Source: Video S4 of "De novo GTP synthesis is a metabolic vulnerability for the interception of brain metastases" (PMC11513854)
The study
The authors culture brain metastasis-initiating cells from patients' brain metastases and test how candidate drugs affect them. One is mycophenolic acid (MPA), a known inhibitor of IMPDH, an enzyme of de novo GTP synthesis.

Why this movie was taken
It is one of four wound healing movies (two patient lines, each with DMSO vehicle or MPA). This one should be BT673, a melanoma brain-metastasis line, with MPA at its IC80. Cells grew for 24 h on both sides of a silicone insert; removing it left a cell-free gap, the 'wound'. Medium then held 2.5% FBS, drug and 250 nM SYTOX green. Single panel, Incucyte, 10x: phase contrast in grey; green is SYTOX, a nucleic acid stain indicating cell death. The printed clock runs from 0 to 2 d 8 h 1 min over 23 frames. Scale bar 400 µm; printed field 0.96 x 1.27 mm.

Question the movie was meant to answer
In the presence of MPA, what do the cells do at the gap over time, and does the gap's width change?

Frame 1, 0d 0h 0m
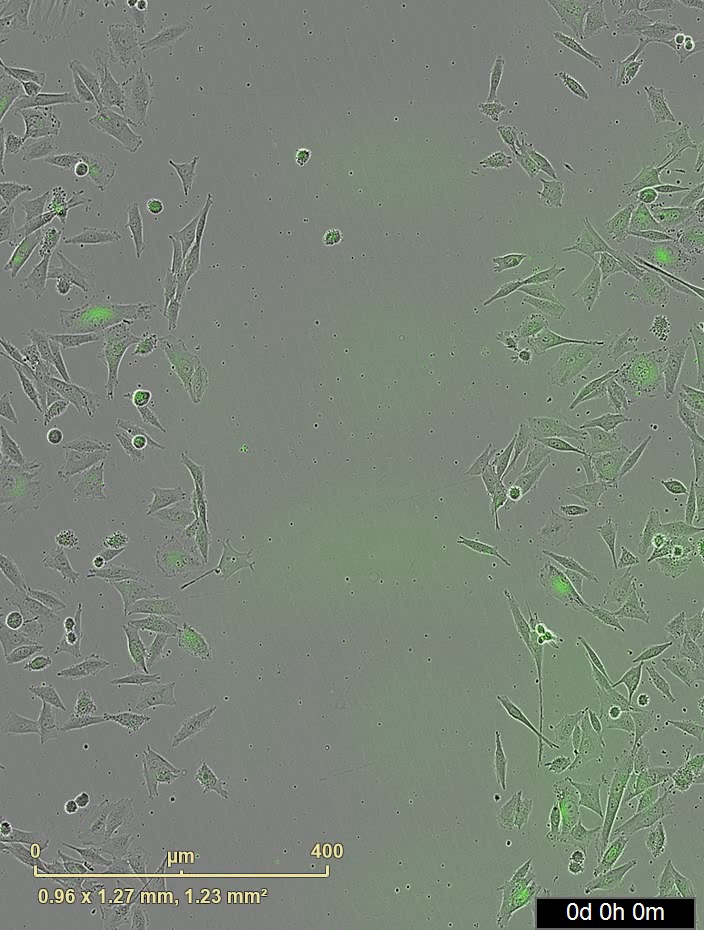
These are melanoma cells from a patient's brain metastasis, growing as two loose populations separated by the strip where the insert stood. Melanoma cells of this type usually crawl individually rather than as a tight sheet: Rac and Cdc42 drive actin protrusion at the front, integrins grip the substrate, and Rho-driven myosin contraction pulls up the rear. Free space gives cells at the margin somewhere to go, and division adds more. Both processes draw on GTP, for Rho-family signalling, tubulin assembly and RNA and DNA synthesis. By blocking IMPDH, MPA should shrink the guanine nucleotide pool, so the experiment asks whether cells short of GTP can still fill the gap.

At time zero the gap is open, roughly 400 µm wide, with only two rounded cells inside it. The populations are subconfluent, with bare substrate between spindle-shaped and polygonal cells. Several margin cells lie parallel to the border, probably because they spread against the insert wall, while a few already point processes into the gap. Most cells are flat and attached. Scattered round cells could be dividing, poorly attached or dying. SYTOX signal is mostly weak and diffuse, partly uneven background, so it does not indicate widespread death. One frame cannot show a drug effect.

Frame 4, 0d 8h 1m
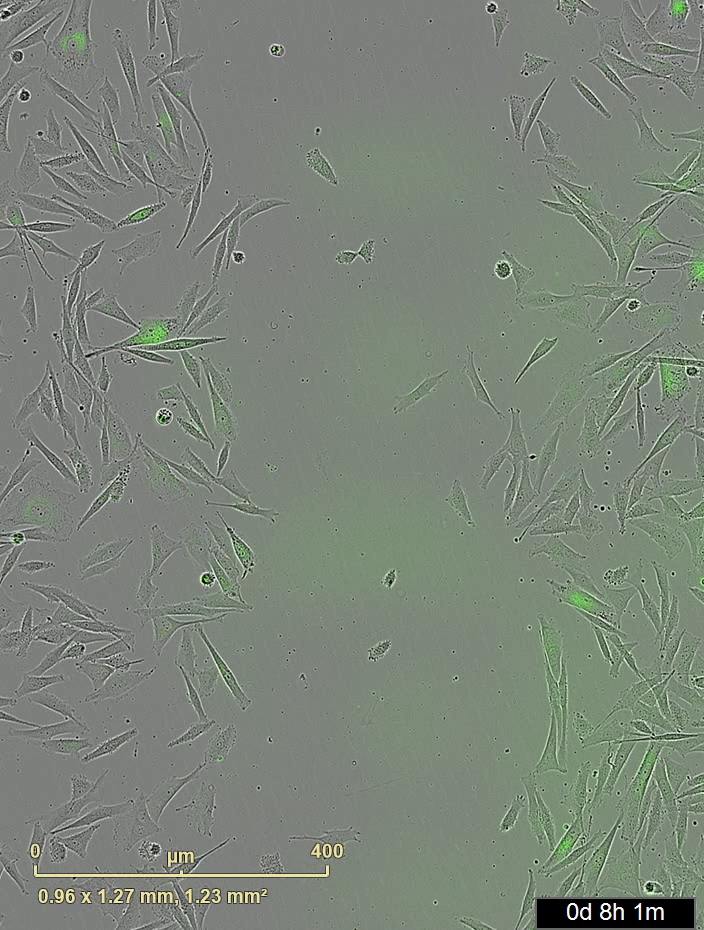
The cells have polarised and begun moving into the gap, so MPA has not stopped motility in these first 8 h. Many angular cells are now slender spindles, as expected when actin protrusion at one end pairs with myosin-driven retraction at the other. The gap narrows only modestly: a field shift of about 35 µm exaggerates the advance of one margin and hides that of the other. Entry is individual, with several detached cells now ahead of the margins. One of the two original rounded cells in the gap has flattened and elongated; the other became a pair by 4 h, probably by dividing.

Death remains sparse. One round SYTOX-positive cell blebs in place, probably dying, but several large spread cells carry signal beside the nucleus, more likely autofluorescence than dead-cell DNA. Existing GTP and salvage may still sustain movement and some division; any slowing needs the DMSO comparison.

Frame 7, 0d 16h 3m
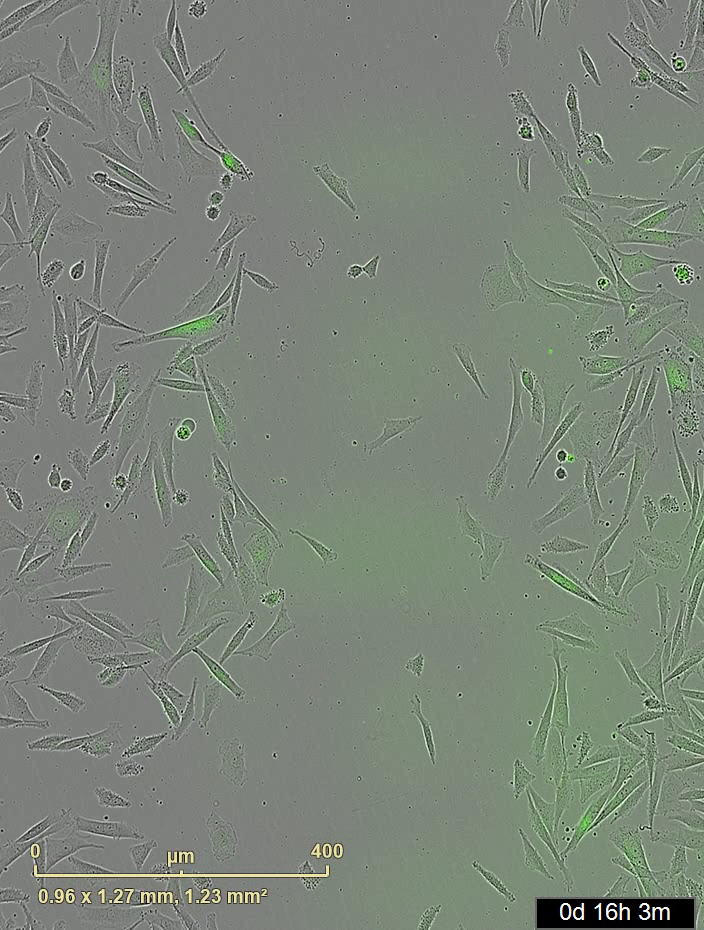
The cells are still motile, but their movement is poorly aimed at the open space, so the gap narrows little and remains well over 300 µm wide. Some margin cells push out while others withdraw processes. One spindle leaves the margin and enters the open space alone. Two small isolated cells in the lower gap probably each end about 100 µm from where they were 8 h earlier, but they change heading and travel mostly along the gap rather than across it. The spindles and the pair higher up mostly turn or reshape near where they were. Actin protrusion and rear retraction evidently still work, and at good speed; what is weak is a sustained outward direction. In other cells, local GTP supply tunes Rac1 activity and mycophenolic acid lowers it [PMC8526568], so falling GTP could do this, but low serum and sparse neighbours could too.

Cell death is rising modestly at most: a few more compact, rounded cells carry SYTOX, and the blebbing one now has a swollen membrane blister, consistent with lost membrane integrity. Other rounded cells lack clear SYTOX and could be dividing or dying. A large signal-bearing cell near the margin elongates between 8 and 12 h, supporting the view that such spread cells are alive.

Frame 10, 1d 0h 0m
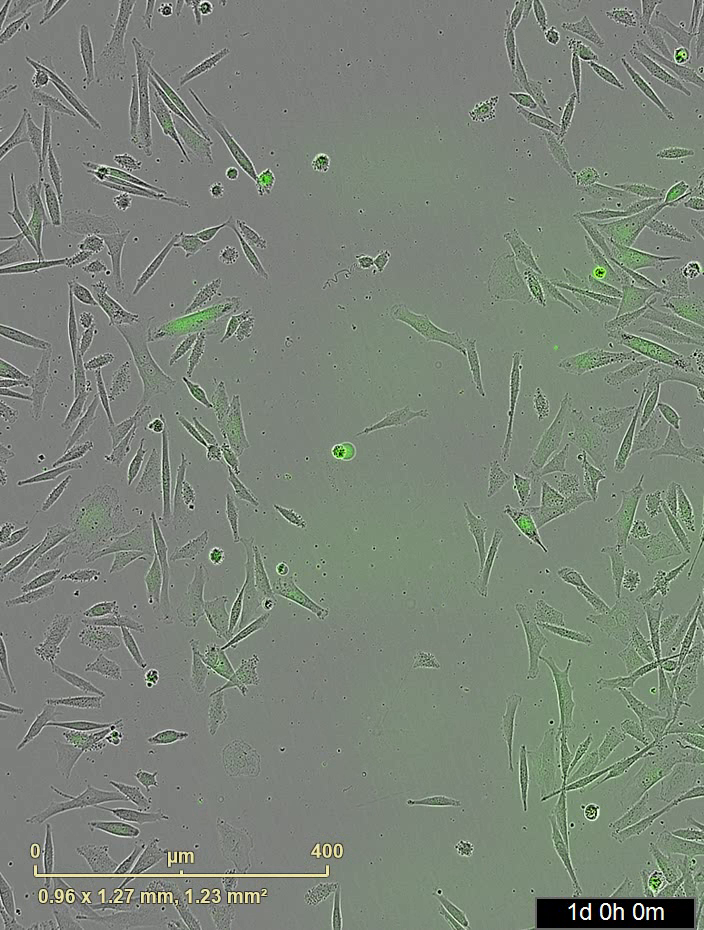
The population is still gaining a little ground: over these 8 h the gap narrows by roughly 15–35 µm, about as slowly as before, to 300–350 µm. Cells also cover slightly more of the substrate. Yet some cells in the gap are losing their grip. Two former spindles there, one high and one near the bottom, have become rough, compact spheres. The upper one carries only the faint signal that living rounded cells in this gap showed at the start, so its membrane is probably intact and neither rounding proves death. A large spread cell appears mid-gap by 20 h and stays attached, origin unclear, and other gap cells still turn and reshape, so protrusion persists.

The blistered SYTOX-positive cell leaves the margin and travels almost 150 µm to mid-gap between 20 and 22 h, almost certainly drifting after detachment rather than crawling. At the upper margin a signal-bearing cell shrinks and rounds, so the earlier view that such spread cells are healthy does not hold for all. Another stays broad and attached while its tail shortens. Guanine nucleotide shortage may be weakening adhesion and survival, but low serum could contribute.

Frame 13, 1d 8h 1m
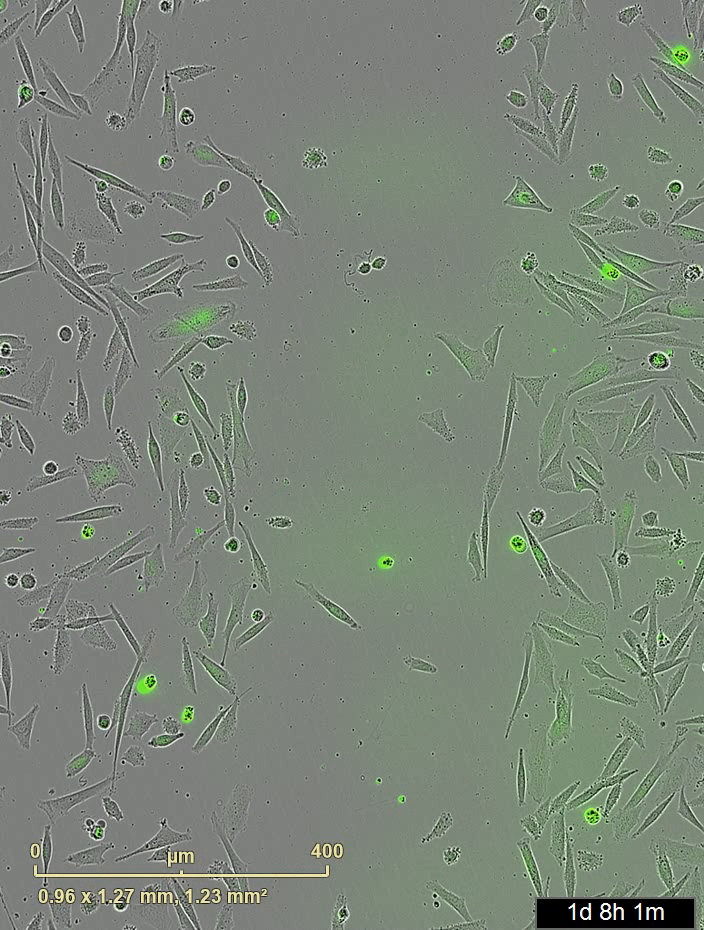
The cells still crawl, but their movement has no net direction into the gap, which stays about 300 µm wide, while rounding and death become more common. The two mid-gap cells nearest one population show this: the large spread cell pulls in its long tail and the spindle below it becomes angular, and both end roughly 40–55 µm closer to the margin, not farther out. One spindle has separated from the opposite margin by about 40 µm. Actin protrusion and rear retraction thus persist without sustained outward polarity.

Bright SYTOX-positive round cells have roughly doubled, mostly within the populations. A broad signal-bearing cell stays elongated until 6 h into this interval, then a dark, granular SYTOX-bearing sphere occupies its place, suggesting abrupt contraction and probable death. In the last 2 h a bright SYTOX-positive sphere apparently passes from the margin to mid-gap, about 130 µm without processes, which is drift of a detached dead cell, not migration. The mid-gap pair also rounds up, without strong SYTOX, and the rough sphere high in the gap stays in place with only faint signal, so neither is clearly dying. Guanine nucleotide depletion fits this late decline, though low serum remains possible.

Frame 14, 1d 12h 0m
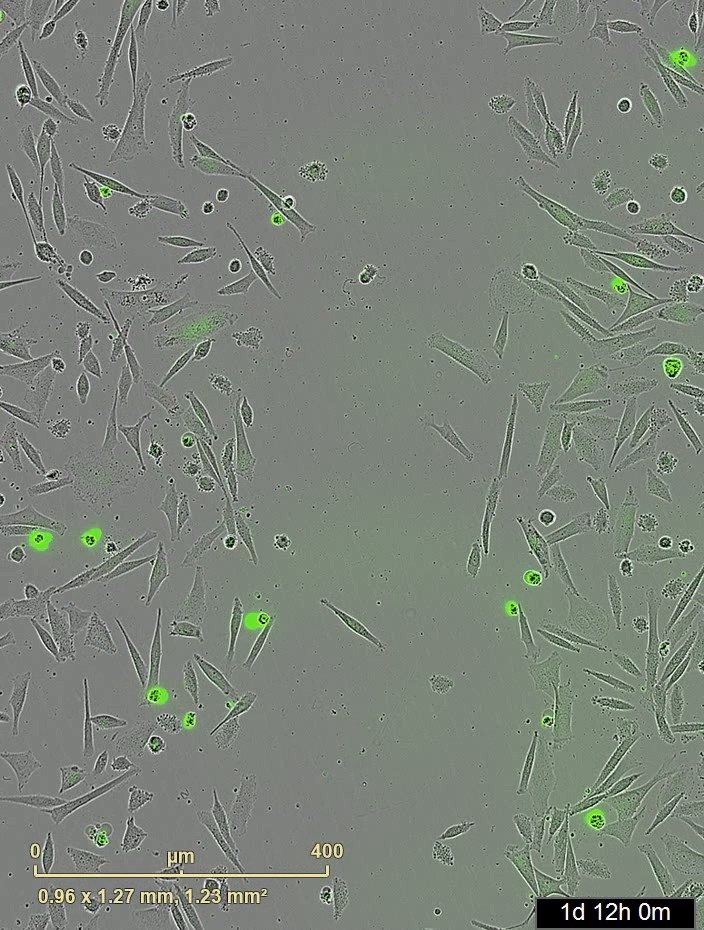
The cells still crawl, but they gain no territory: the margins hold and the gap stays about 300 µm wide. The spindle in the lower mid-gap moves about 30 µm farther from its population, so individual outward travel is not abolished. The large spread cell near the opposite margin narrows almost in place, and its angular neighbour becomes a spindle. Below them, a short spindle rounds into a rough, compact cell.

More cells now have leaky membranes. A round cell beside a margin spindle had little SYTOX 4 h ago and is now bright, so rounding preceded dye entry here. Inside the opposite population, a dark granular sphere also brightens, probably the earlier contracted cell; its collapse came first and full dye entry followed within about 4 h. The bright cell in mid-gap has gone, presumably adrift. The former pair still consists of two bodies, now overlapping, one smooth and dark and the other granular, without strong SYTOX. Prolonged GTP shortage could cause this loss of adhesion and viability, but the frames cannot separate it from low serum.

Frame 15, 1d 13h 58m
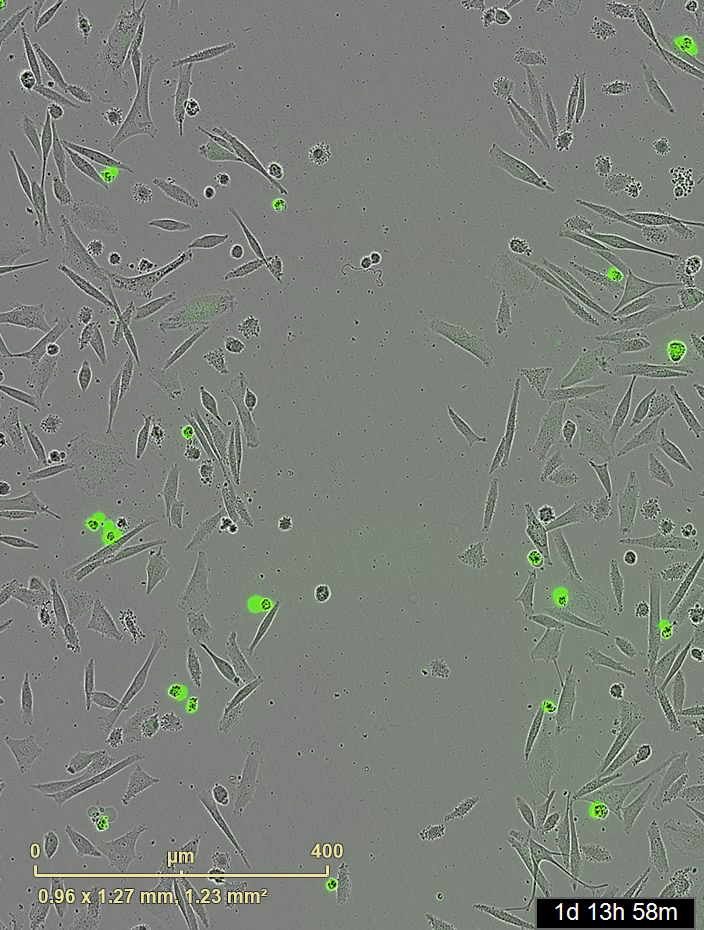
The margins still trade gains for losses, so the gap stays about 300 µm wide. High on one side, a margin spindle shortens and its front reaches about 40 µm farther into the open space; opposite it, a spindle withdraws its leading tip by a similar distance. Protrusion and contraction still work, but cells do not hold an outward direction.

The lower mid-gap spindle, which had been advancing, has become a smooth, SYTOX-negative sphere near its rear end. Mitotic rounding or loss of adhesion could produce this; only division or later dye entry would tell them apart. Lower on the opposite margin, a spindle contracts into a rough, angular cell.

Within one population, a spindle seems to have shrunk into a granular body without strong SYTOX, perhaps before membrane failure. A nearby SYTOX-positive cell shifts about 80 µm without visible processes, so it is probably adrift. The mid-gap pair is now two smooth, round bodies in contact, still without strong SYTOX, so both have withdrawn their processes but their membranes appear intact.

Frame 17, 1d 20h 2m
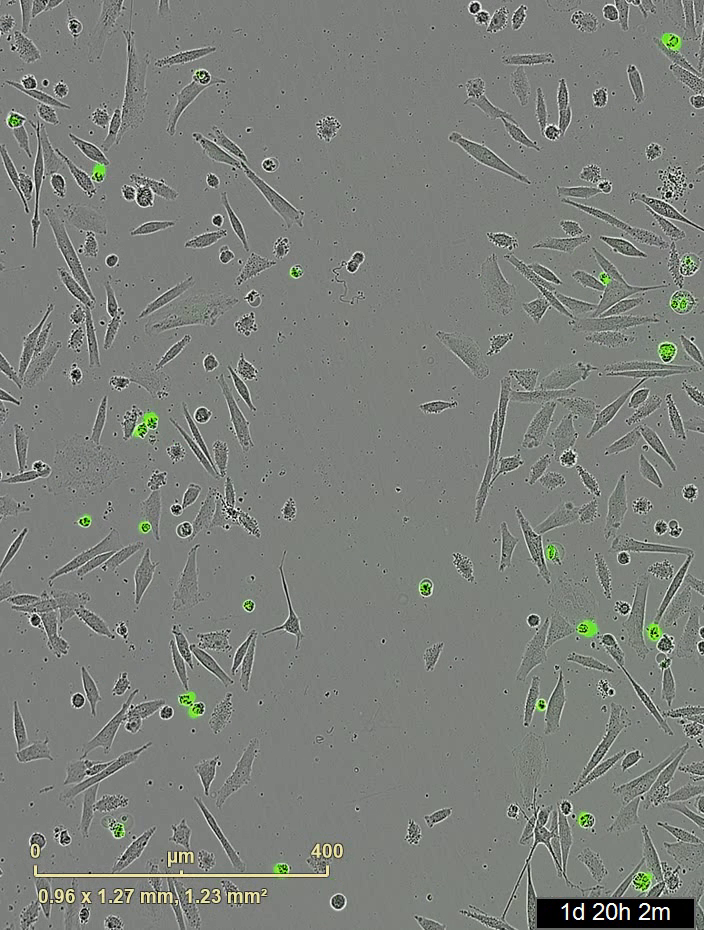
Some cells still crawl outward, and for once gains slightly exceed losses: the gap narrows by perhaps 20–30 µm, to about 300 µm or a little less, although single cells can shift the margin by that much. High on opposite margins, two spindles push their fronts roughly 40 µm into the open space, and a mid-gap spindle shortens while moving about as far from its population. Across from the lower one, an angular cell instead collapses into a rough, compact body.

The smooth, SYTOX-negative sphere flattens again within 2 h as a single cell, then contracts into a small body with a long, thin process. Its rounding was therefore reversible and not death; no sister cell appears, so completed division is unlikely. Actin and adhesion can evidently still be rebuilt.

Cells with clear SYTOX rise from roughly 18 to 22–25, some only faintly stained, consistent with continuing membrane failure. The diffuse signal of flat, attached cells fades together with the background haze, so that loss is probably an imaging effect. One positive sphere apparently crosses to mid-gap and returns, and another probably leaves the opposite margin: passive drift, not invasion. Progressive guanine nucleotide shortage remains plausible, but low serum could contribute.

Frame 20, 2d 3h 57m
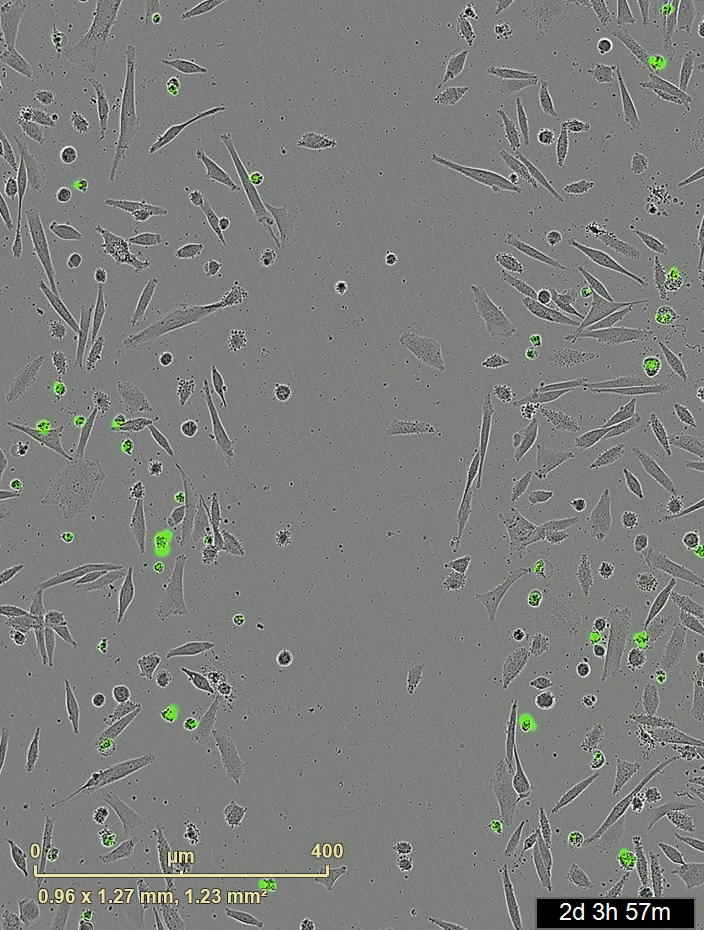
The cells keep reshaping and occasionally crawl outward, but membrane failure accelerates and the gap stays about 300 µm wide. The large mid-gap cell travels roughly 30–35 µm farther from its population while remaining flat, so a coupled protrusion-retraction cycle still works in individual cells. High in the gap, the sphere that had stayed rounded for more than a day respreads into an elongated cell. It was therefore alive throughout: prolonged rounding here is reversible loss of spreading, not necessarily death.

The cell with the thin process retracts it and rounds again by 2d 0h, staying SYTOX-negative and undivided for the next 4 h. Its repeated rounding suggests unstable adhesion rather than mitosis, though its fate is unknown. The mid-gap round pair separates by about 80 µm without visible processes, probably by drifting.

SYTOX-positive cells rise from about 22–25 to nearly 40, mostly within the populations and mostly in the first 2 h of this interval. Behind the margin, another cell becomes a cluster of granular bodies, possibly apoptotic. Depleted guanine nucleotides could limit survival and replacement by division, but low serum remains an alternative.

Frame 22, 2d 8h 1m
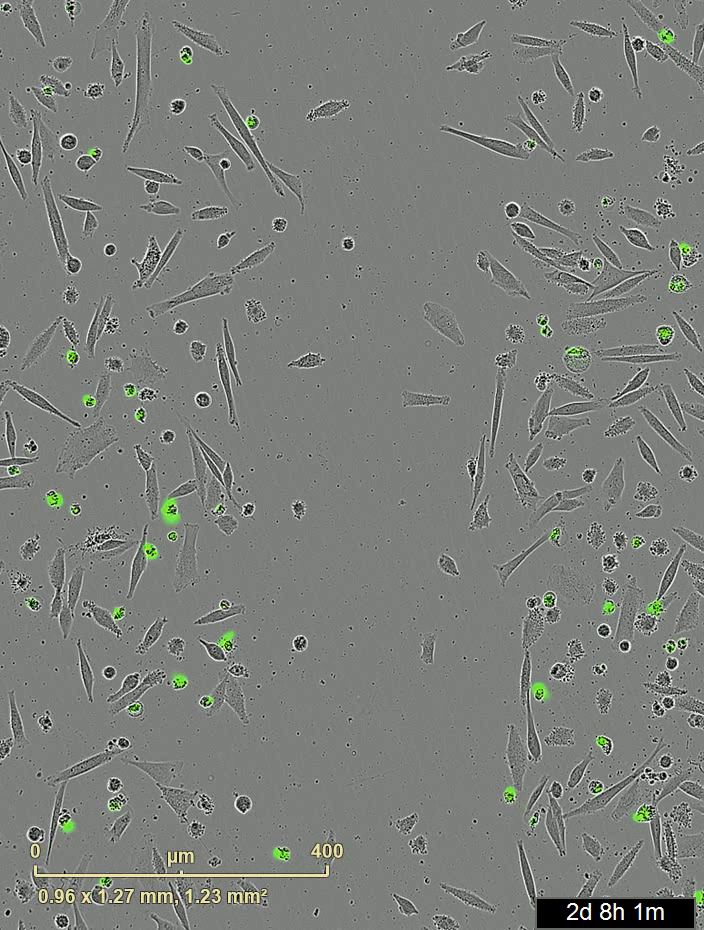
The population ends the recording stalled: the cells remain mobile, but the gap stays about 300 µm wide, having narrowed from roughly 400 µm mostly early on. Across the gap, flat cells barely move relative to the margins, while one compact cell leaves a margin and advances about 40 µm. One dark, SYTOX-negative sphere respreads into a spindle; another, probably the repeatedly rounding cell, flattens by 2d 6h and rounds again by 2d 8h. Living cells can thus still rebuild actin and adhesions, but some cannot hold them.

Within one population, a long flat cell collapses within 2 h into a blebbing, granular mass beside an intact neighbour. It lacks strong SYTOX, so blebbing precedes membrane failure, as in apoptosis. SYTOX-positive cells number about 40–50, so death persists without a clear further surge.

Guanine nucleotide shortage could explain weak directed migration, unstable adhesion and poor survival together. Attributing them to MPA rather than low serum requires the DMSO movie.

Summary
These melanoma cells migrate singly: actin protrusion advances the front, integrins hold the substrate, and myosin contraction retrieves the rear. At 0 h, subconfluent populations flank a gap about 400 µm wide. By 8 h, many cells have become spindles and some have entered it, so motility machinery works under MPA. The gap keeps narrowing slowly to about 300–350 µm by 24 h and loses little more afterwards. The cells never lose motility, and isolated cells may move 100 µm in 8 h, but they lack sustained outward travel. The area they cover grows by about two fifths in the first day and then stops growing. Meanwhile, rounding and death increase. Clearly SYTOX-positive cells number about 18 just before 1d 20h, 22–25 at 1d 20h and 40–50 at the end, many rounded or granular. Some SYTOX-negative round cells respread, so adhesion can still recover. IMPDH inhibition is known to deplete GTP, and in other cells MPA lowers Rac1 activity [PMC8526568]; shortage could also limit nucleic acid synthesis and division. Early movement followed by decline fits gradual depletion, but GTP was not measured.

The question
The cells enter the gap individually but do not close it. Its width falls from roughly 400 to 300 µm, about a quarter, mostly within 24 h. The frames at 0 h, 16 h and 1d 0h show early entry and slow narrowing; those at 1d 12h, 1d 20h and 2d 8h show the near-stall, with isolated cells still reshaping in the open space as death rises. Widths are approximate because margins are ragged and the field shifts. In the partner movie on the same clock, presumably the same line in DMSO, the gap starts wider but loses about two thirds of its width by 2d 8h. Its cell-covered area nearly triples while bright SYTOX objects only about double. If both wells had the same low serum, serum alone does not explain the stall, and MPA probably does, through less outward movement, less population growth and more death together. This is one field per condition, with unequal starting gaps and identities inferred from file order.

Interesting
1. Some SYTOX-negative cells round and respread; one high in the gap stayed rounded for more than a day and then elongated, and another flattened by 1d 16h, rounded by 2d 0h and flattened again by 2d 6h. I am fairly sure rounding was reversible, less so of the second cell's identity after 2d 0h. It could reflect unstable adhesion rather than mitosis. Image paxillin and a chromatin marker, then add guanosine.

2. Some cells collapse or bleb before strong SYTOX entry, including a long cell near the end. SYTOX therefore probably lags commitment to death and undercounts it. I am moderately sure; the sequence fits apoptosis but does not prove it, and in lymphoid cells MPA triggers caspase-independent necrosis [PMC2675064]. Add a caspase-3/7 reporter and annexin V, with and without a caspase inhibitor.

3. Large spread cells carry diffuse signal beside the nucleus early. One signal-bearing cell later contracted into a sphere that filled with SYTOX, but another stayed flat and attached to the end while its signal faded with the background haze. The partner movie has such cells too, so they are probably an autofluorescent or stressed subset not created by MPA. My confidence is low. Image dye-free wells, stain lysosomes and senescence-associated β-galactosidase, and track their fates with and without MPA.

